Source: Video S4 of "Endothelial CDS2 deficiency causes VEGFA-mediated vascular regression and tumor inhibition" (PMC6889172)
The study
The authors remove or knock down CDS2, an enzyme that recycles phosphoinositide lipids, and test how blood vessels respond to the growth factor VEGFA, using live zebrafish embryos and mice.

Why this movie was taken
It follows single endothelial cells in the trunk vasculature of a live, anaesthetised embryo injected with a cds2 morpholino (knockdown) and overexpressing vegfa; in this study vegfa is induced by heat shock of a hsp:vegfaa transgene. The trunk vasculature includes intersegmental vessels and the axial vessels. The fli1a:ngfp transgene marks endothelial nuclei (green). One panel, confocal time-lapse, 14 min per frame. The legend gives 52-72 h post fertilization; the printed clock runs from 00:00:00 to 15:38:00 (h:min:s), so it covers less than the stated 20 h. Scale bar 40 µm. Magenta arrowheads mark some nuclei; the legend does not explain them. A companion movie shows a wild-type embryo at 23-42 h.

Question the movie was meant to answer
What do individual endothelial cells of the trunk vessels do over time under these conditions, in position, number and fate?

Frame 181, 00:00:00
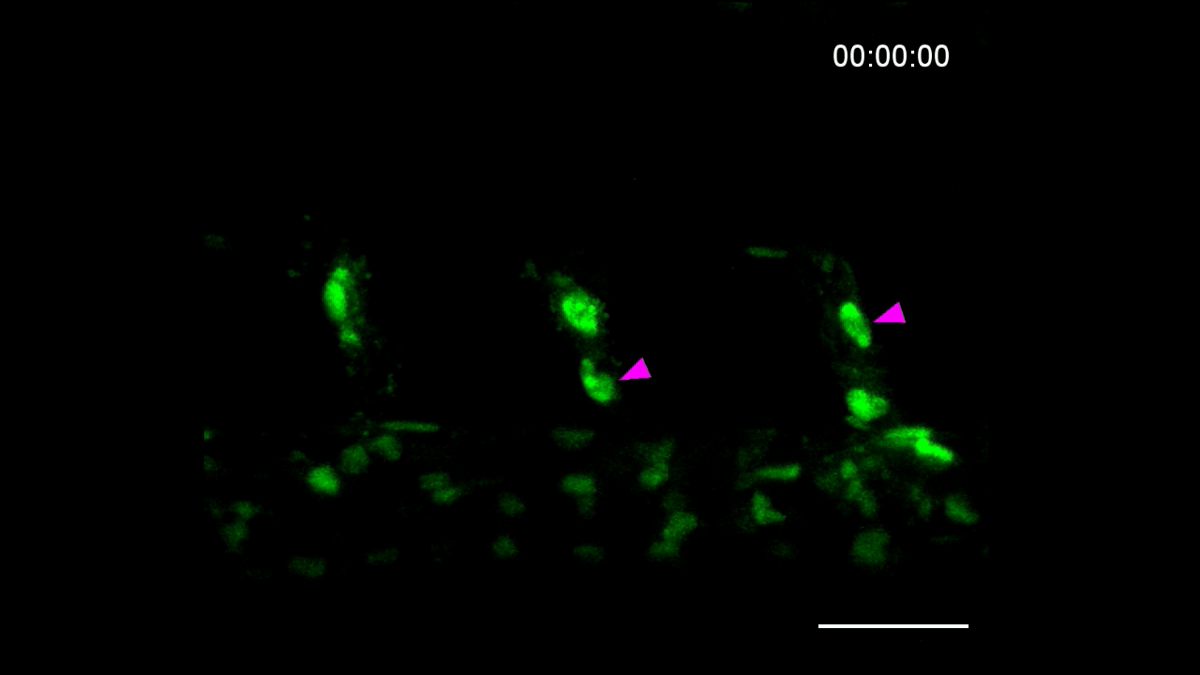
The endothelial cells here belong to the embryo's trunk circulation: axial vessels run along the body, and intersegmental vessels (ISVs) climb from them between the somites. Normally, VEGFA from surrounding tissue activates endothelial VEGF receptors, tip cells lead each sprout dorsally, and stalk cells follow and divide. In wild-type embryos the sprouts join into a dorsal longitudinal vessel by roughly a day and a half. The receptors signal partly through PLCγ, which cleaves the phosphoinositide PIP2, and PI3-kinase draws on the same lipid. CDS2 helps rebuild that pool; in CDS2-depleted human endothelial cells, added VEGFA runs PIP2 down (PMC7058007). Vegfa was induced here by heat shock at 28 h, a day before imaging, so how much remains is not known.

At the start, fli1a:ngfp shows three ISVs holding only one or two prominent nuclei each, above a more crowded, dimmer population in the axial vessels. The ISV nuclei sit in the lower part of the trunk, and no continuous dorsal row is visible. At about 52 h this suggests short or stalled sprouts, although a nuclear marker cannot show how far the cell bodies reach. Small GFP-bearing bodies fringe the left ISV and the tip of the middle one, probably shed cell fragments, so cell loss may already be under way; sprout tips in the companion cds2 mutant without vegfa induction shed similar beads. The marked nuclei, the lower one in the middle ISV and the upper one in the right ISV, look intact. Their fate cannot yet be judged.

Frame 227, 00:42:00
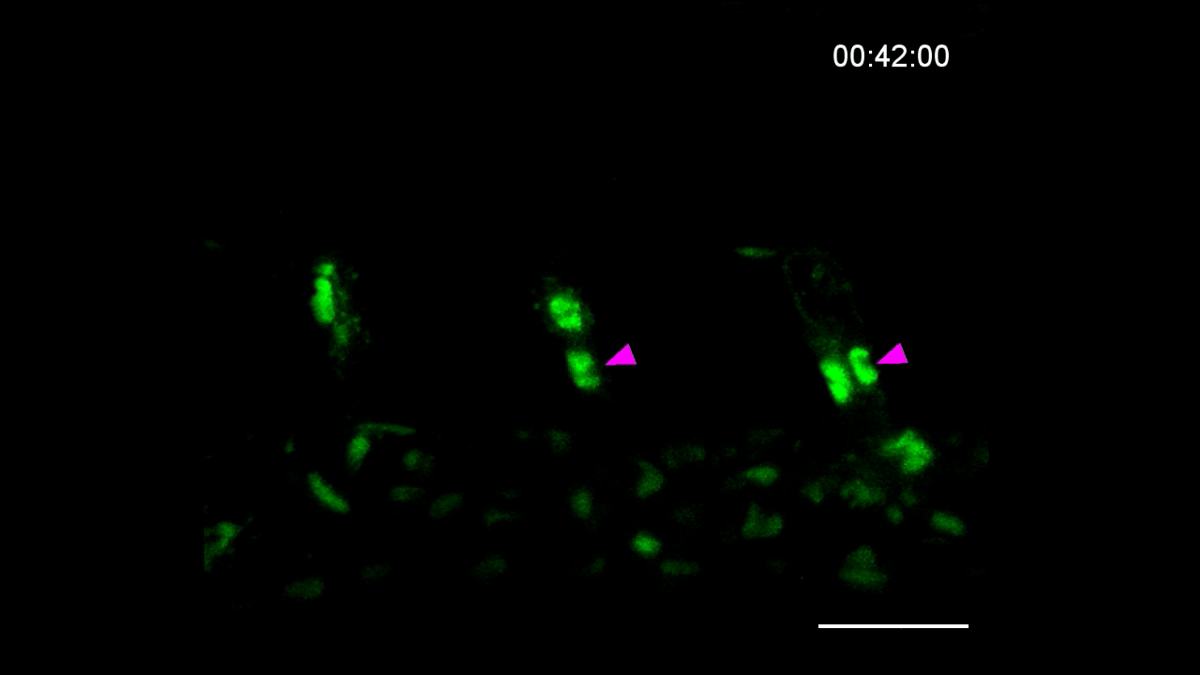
Endothelial cells in the right ISV are rearranging, and the marked one is sending its nucleus backward, toward the axial vessels. It drops roughly 11 µm while the unmarked nucleus below rises several micrometres, until they lie side by side. Their opposite directions rule out drift of the embryo. Two nuclei remain throughout, so this is movement without division.

Faint reporter outside the nuclei outlines a sprout that still reaches well above them, so the nucleus has retreated without a matching collapse of the sprout. This partly answers the earlier question of how far the cell bodies extend. Whether the whole cell is sliding back or only its nucleus is unclear. Weakened VEGFA signalling from poor PIP2 resupply could remove the forward drive, but ordinary stalk-cell shuffling or responses to flow could look similar.

In the middle ISV, the marked nucleus straightens and edges closer to its upper neighbour; the left ISV barely changes. No nucleus in the three ISVs visibly breaks up.

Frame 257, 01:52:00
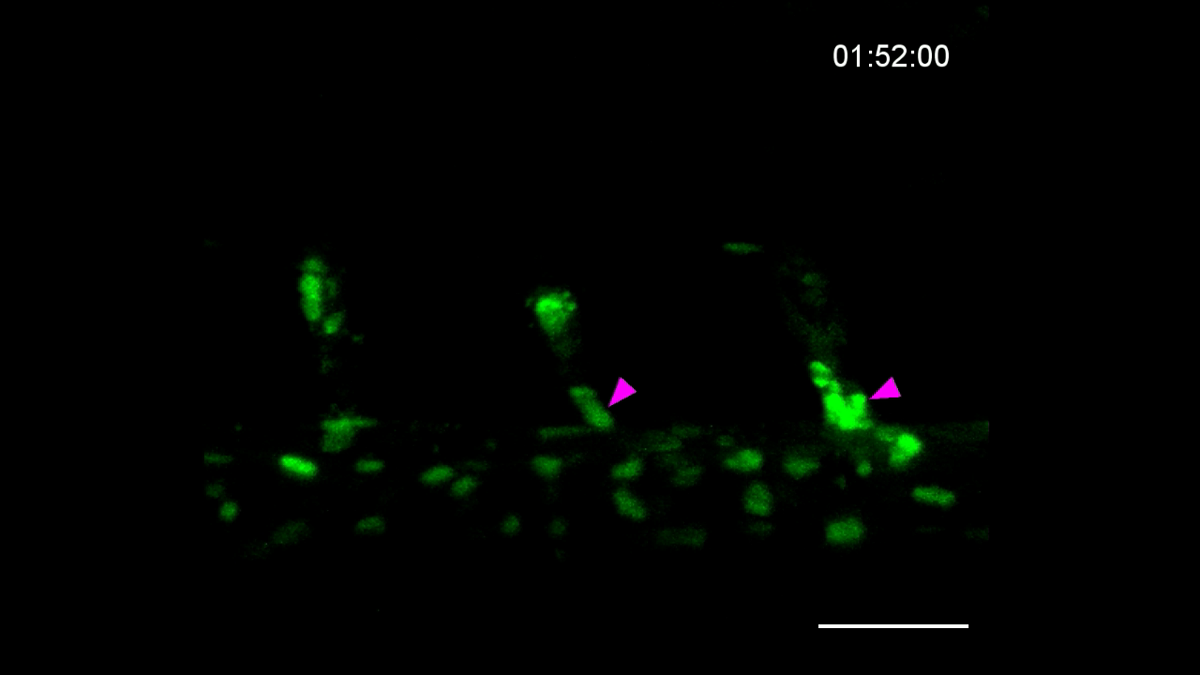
Marked endothelial cells in two ISVs are now moving their nuclei toward the axial vessels. In the middle ISV, the marked nucleus barely shifts until about 01:24, then slides down roughly 9 µm in under half an hour, reversing its earlier approach to its neighbour. It stretches and reaches the dorsal edge of the axial vessels while the upper nucleus stays behind. Between 01:38 and 01:52 the axial nuclei also shift up about 5 µm and the wall brightens, probably as it comes into the imaged depth, so part of the closing gap belongs to the wall. The unmoved upper neighbour, and a dim nucleus beside the right sprout's tip that shifts less than 1 µm vertically, show that the descent itself is real.

In the right ISV, the unmarked nucleus first rises and the marked one descends. Another nucleus then moves up from the base, and by 01:52 they form a tight cluster near the vessel root. The third nucleus therefore came from below, with no clear mitosis in the ISV. The beaded upper part could be a squeezed nucleus or early fragmentation.

Retreat in two vessels fits failing VEGFA-driven forward migration, probably from PIP2 shortage, although flow-driven movement remains possible. Nuclei alone cannot show whether the sprouts themselves have retracted.

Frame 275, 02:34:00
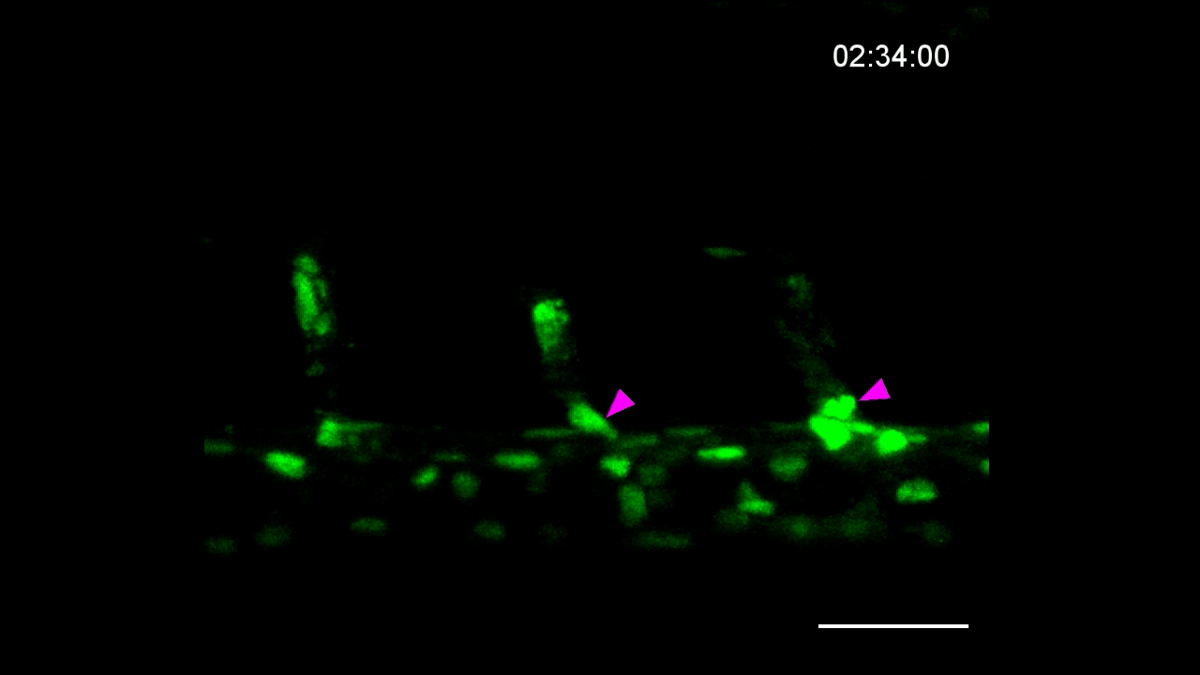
Endothelial cells in the right and middle ISVs keep drawing back and now sit at the junction with the axial vessels. In the right ISV, the beaded upper extension pulls down into the cluster between 01:52 and 02:06. That favours a nucleus squeezed while moving over the fragmentation I raised earlier, since no debris stays behind. The cluster then compacts more slowly, its lower part settling into the axial roof with the marked nucleus on top. No mitotic figure is visible in the cluster, but overlap prevents a reliable count. In the middle ISV, the marked nucleus sinks only about 3 µm more and tilts toward the axial wall, while its upper neighbour stays behind, so the two cells retreat independently.

In the lower axial wall beneath the right ISV, probably the vein, one cell appears to enter mitosis. Its rounded nucleus loses its outline at 02:06 and nuclear GFP spreads through a broad haze, as expected when the nuclear envelope opens; by 02:34 the haze has two faint centres.

Faint reporter still outlines the emptied right sprout, so cell body or wall may remain. With PIP2 short, weak PI3-kinase output probably fails to sustain dorsal polarity. In other vessels endothelial cells polarise and migrate against flow (PMC4401640), and flow is not visible here. The left ISV holds its position.

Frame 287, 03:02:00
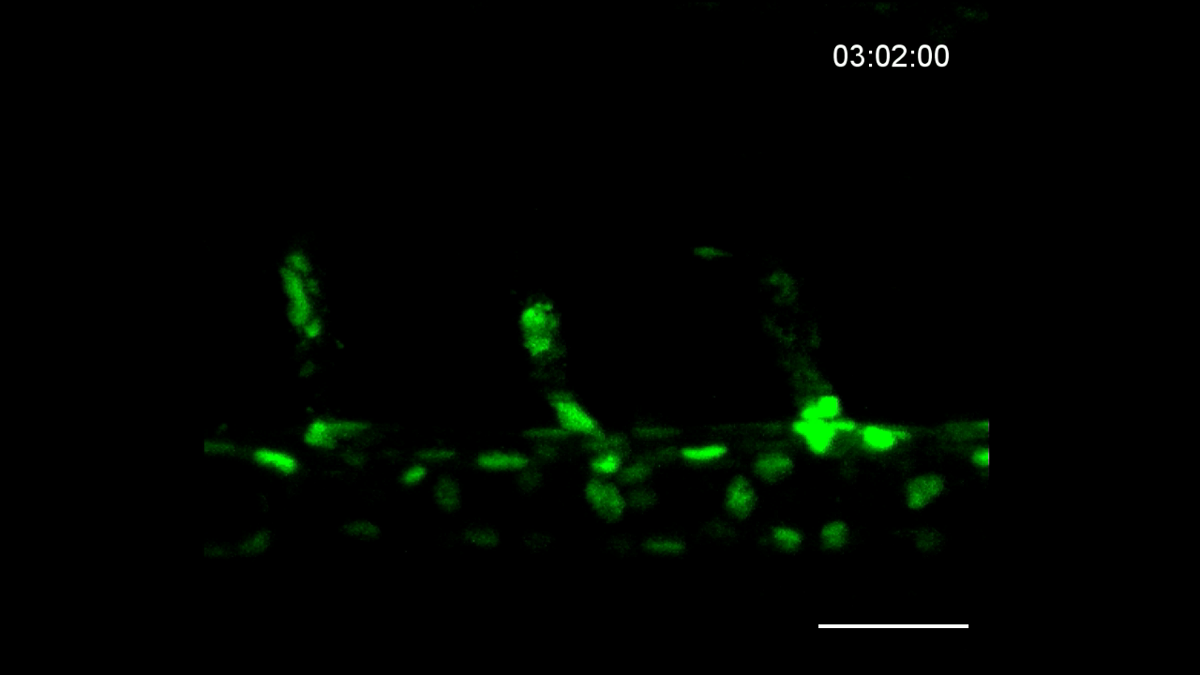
The retreating endothelial cells have paused at the vessel roots. After allowing for a shared sideways drift of about 4 µm, the right cluster and the middle ISV's lower nucleus keep their places at the axial roof. Faint reporter still outlines the right sprout above the cluster, so losing nuclei from the ISV has not yet erased its wall or cell remnant. The middle ISV's upper nucleus looks more lobed but does not follow its neighbour down.

The clearest change is in the lower axial wall beneath the right ISV, where one cell has very likely finished mitosis. The haze left by its dispersed nuclear GFP gives way by 02:48 to two compact nuclei about 14 µm apart, which sharpen by 03:02 as re-formed nuclei re-import GFP. Dividing endothelial cells in the companion wild-type movie look the same: GFP floods the cell body for about half an hour, then returns to two daughters. CDS2 knockdown has therefore not stopped all axial cells from cycling, even while ISV cells fail to advance.

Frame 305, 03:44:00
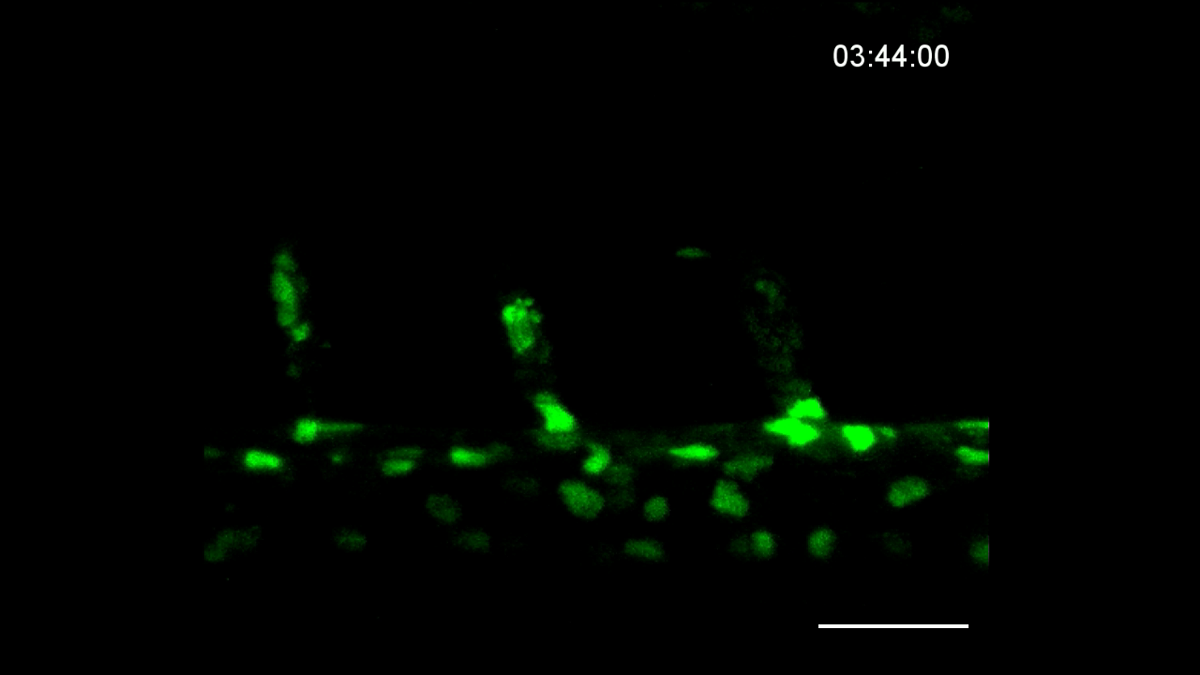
At least one retreated endothelial cell is now settling into the axial roof rather than going back up its ISV. In the right cluster, the lower nucleus stays compact until 03:30, then flattens and stretches along the axial wall by 03:44, while its upper partner remains perched at the ISV mouth. This probably reflects a change of polarity from the sprout axis to the axial vessel axis, although nuclei cannot show whether the cell's junctions have moved too.

In the middle ISV, the lower nucleus shortens against the axial roof, with a dimmer nucleus visible beneath it. Its upper neighbour holds position, but its upper edge is beaded, which could mean nuclear folding or early breakup. Faint reporter persists in the right sprout.

The two lower-wall nuclei move about 3 µm farther apart by 03:16 and remain intact, supporting a completed division. A compact nucleus appearing within the axial region at 03:44 has no visible sister, so it more likely entered the imaged depth. The left ISV holds.

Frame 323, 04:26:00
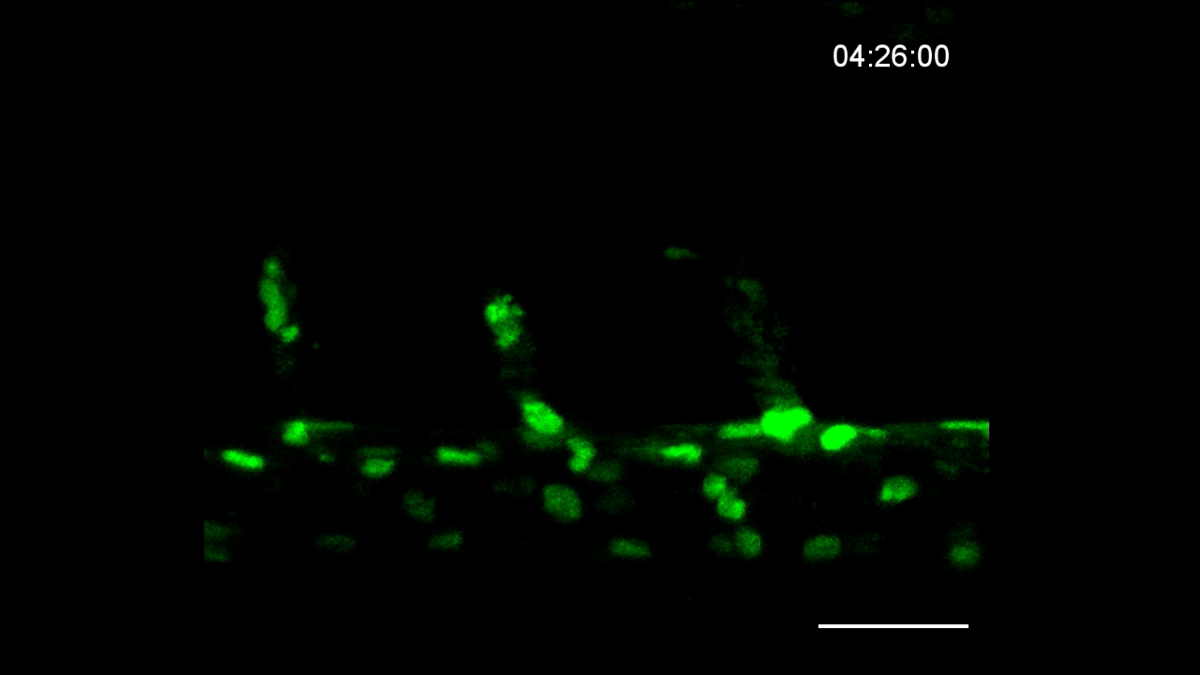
The retreated endothelial cells are being absorbed into the axial roof. In the right cluster, the lower nucleus stretches along the wall from 03:58 and, after allowing for drift, its leading end advances about 8 µm. By 04:26 it probably lies beside the junction, while the upper nucleus sinks about 4 µm into the vacated space. This sequence fits cells turning from the sprout axis to the axial vessel axis, as expected if VEGFA no longer sustains dorsal polarity. Faint reporter still marks the emptied sprout.

The middle ISV's lower nucleus shortens at its root; its upper neighbour stays beaded but sheds no fragments, which weakens the case for breakup.

In the lower wall, the presumed daughters part by another 3-4 µm and one elongates, consistent with respreading after division.

Compact nuclei between the axial walls appear in different places from frame to frame, so some are probably motile, perhaps fli1a-expressing blood progenitors. The tight pair at 04:26 could be a division or one such cell beside a resident nucleus.

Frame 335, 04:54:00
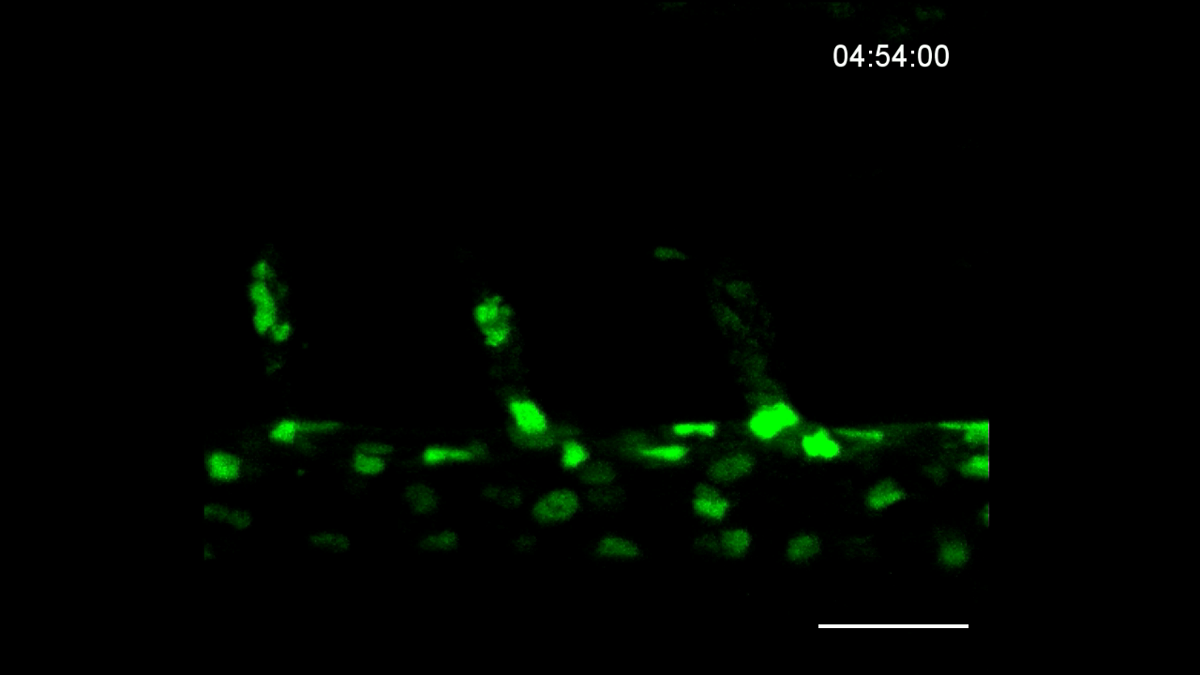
Endothelial cells at the right ISV's root are now dispersing along the axial roof, after a shared drift of about 3 µm is allowed for. The elongated nucleus that touched the cluster slides away from the junction by about 5 µm by 04:40 and a further 3-4 µm by 04:54, opening a clear gap. It is probably a former ISV cell completing incorporation into the axial wall, though a resident wall cell passing the junction is possible. The nucleus remaining at the mouth holds its place, and the lobed one beyond it shifts only slightly. Faint reporter still outlines the emptied sprout, so cell remnant or wall outlasts the nuclear retreat.

The middle ISV's upper and lower nuclei and the left ISV stay put, with no fragments shed.

The tight axial pair separates by 04:40, and one partner moves toward the roof and is gone by 04:54 while the other remains. That favours a motile cell passing a resident over division, although a daughter leaving the imaged depth cannot be excluded.

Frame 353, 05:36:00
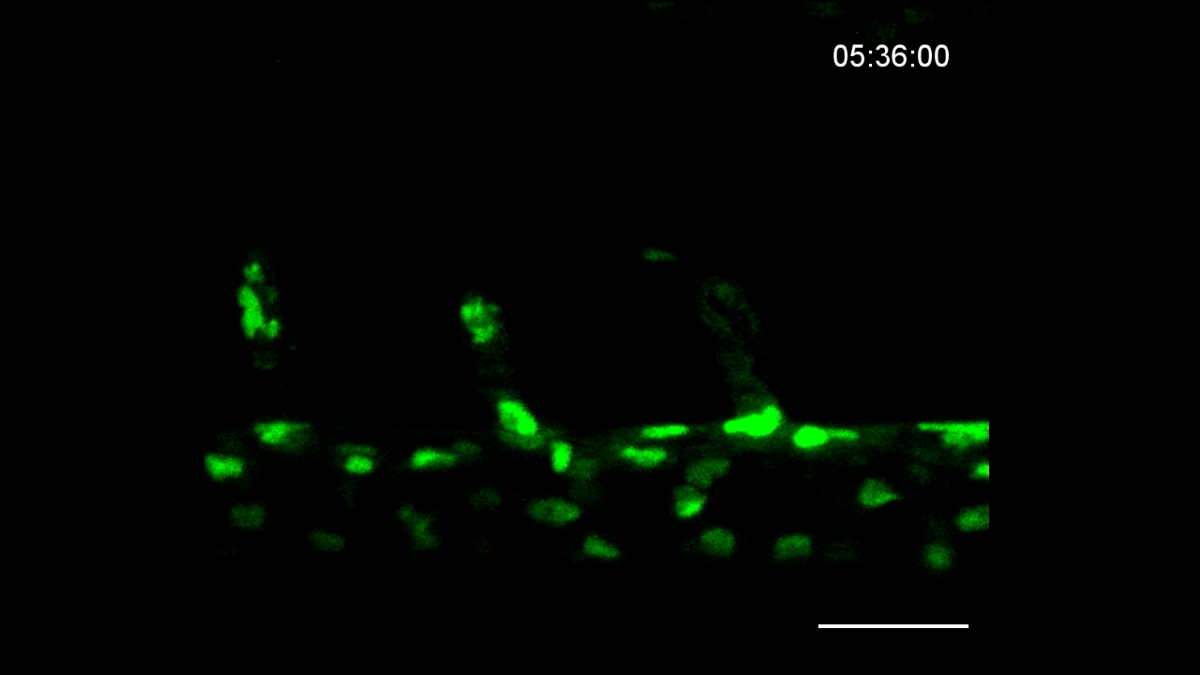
Two endothelial nuclei still overlap at the mouth of the right ISV, and one of them is now spreading along the axial roof. The mass stays compact until 05:08, then shows a flattened part by 05:22. By 05:36 this flat part reaches about 4 µm farther along the roof, after allowing for about 3 µm of shared drift, while a rounded knob stays perched at the junction. The two parts are best read as a flat nucleus joining the wall and a rounder one still in the ISV mouth, since three nuclei gathered here and only one has moved off. The elongated nucleus ahead moves about 4-5 µm the same way, so the gap between them is kept. That order could reflect collective migration along the axial vessel, guided by junctions or by flow, once VEGFA signalling no longer holds the sprout's dorsal polarity. On the other side of the junction, the lobed nucleus rounds and lines up with the roof without following.

Faint reporter in the emptied sprout traces two margins around a darker centre, possibly a remaining wall and lumen, so nuclear exit still precedes loss of the vessel itself. The middle and left ISV nuclei hold position and shed no fragments, and no clear division appears.

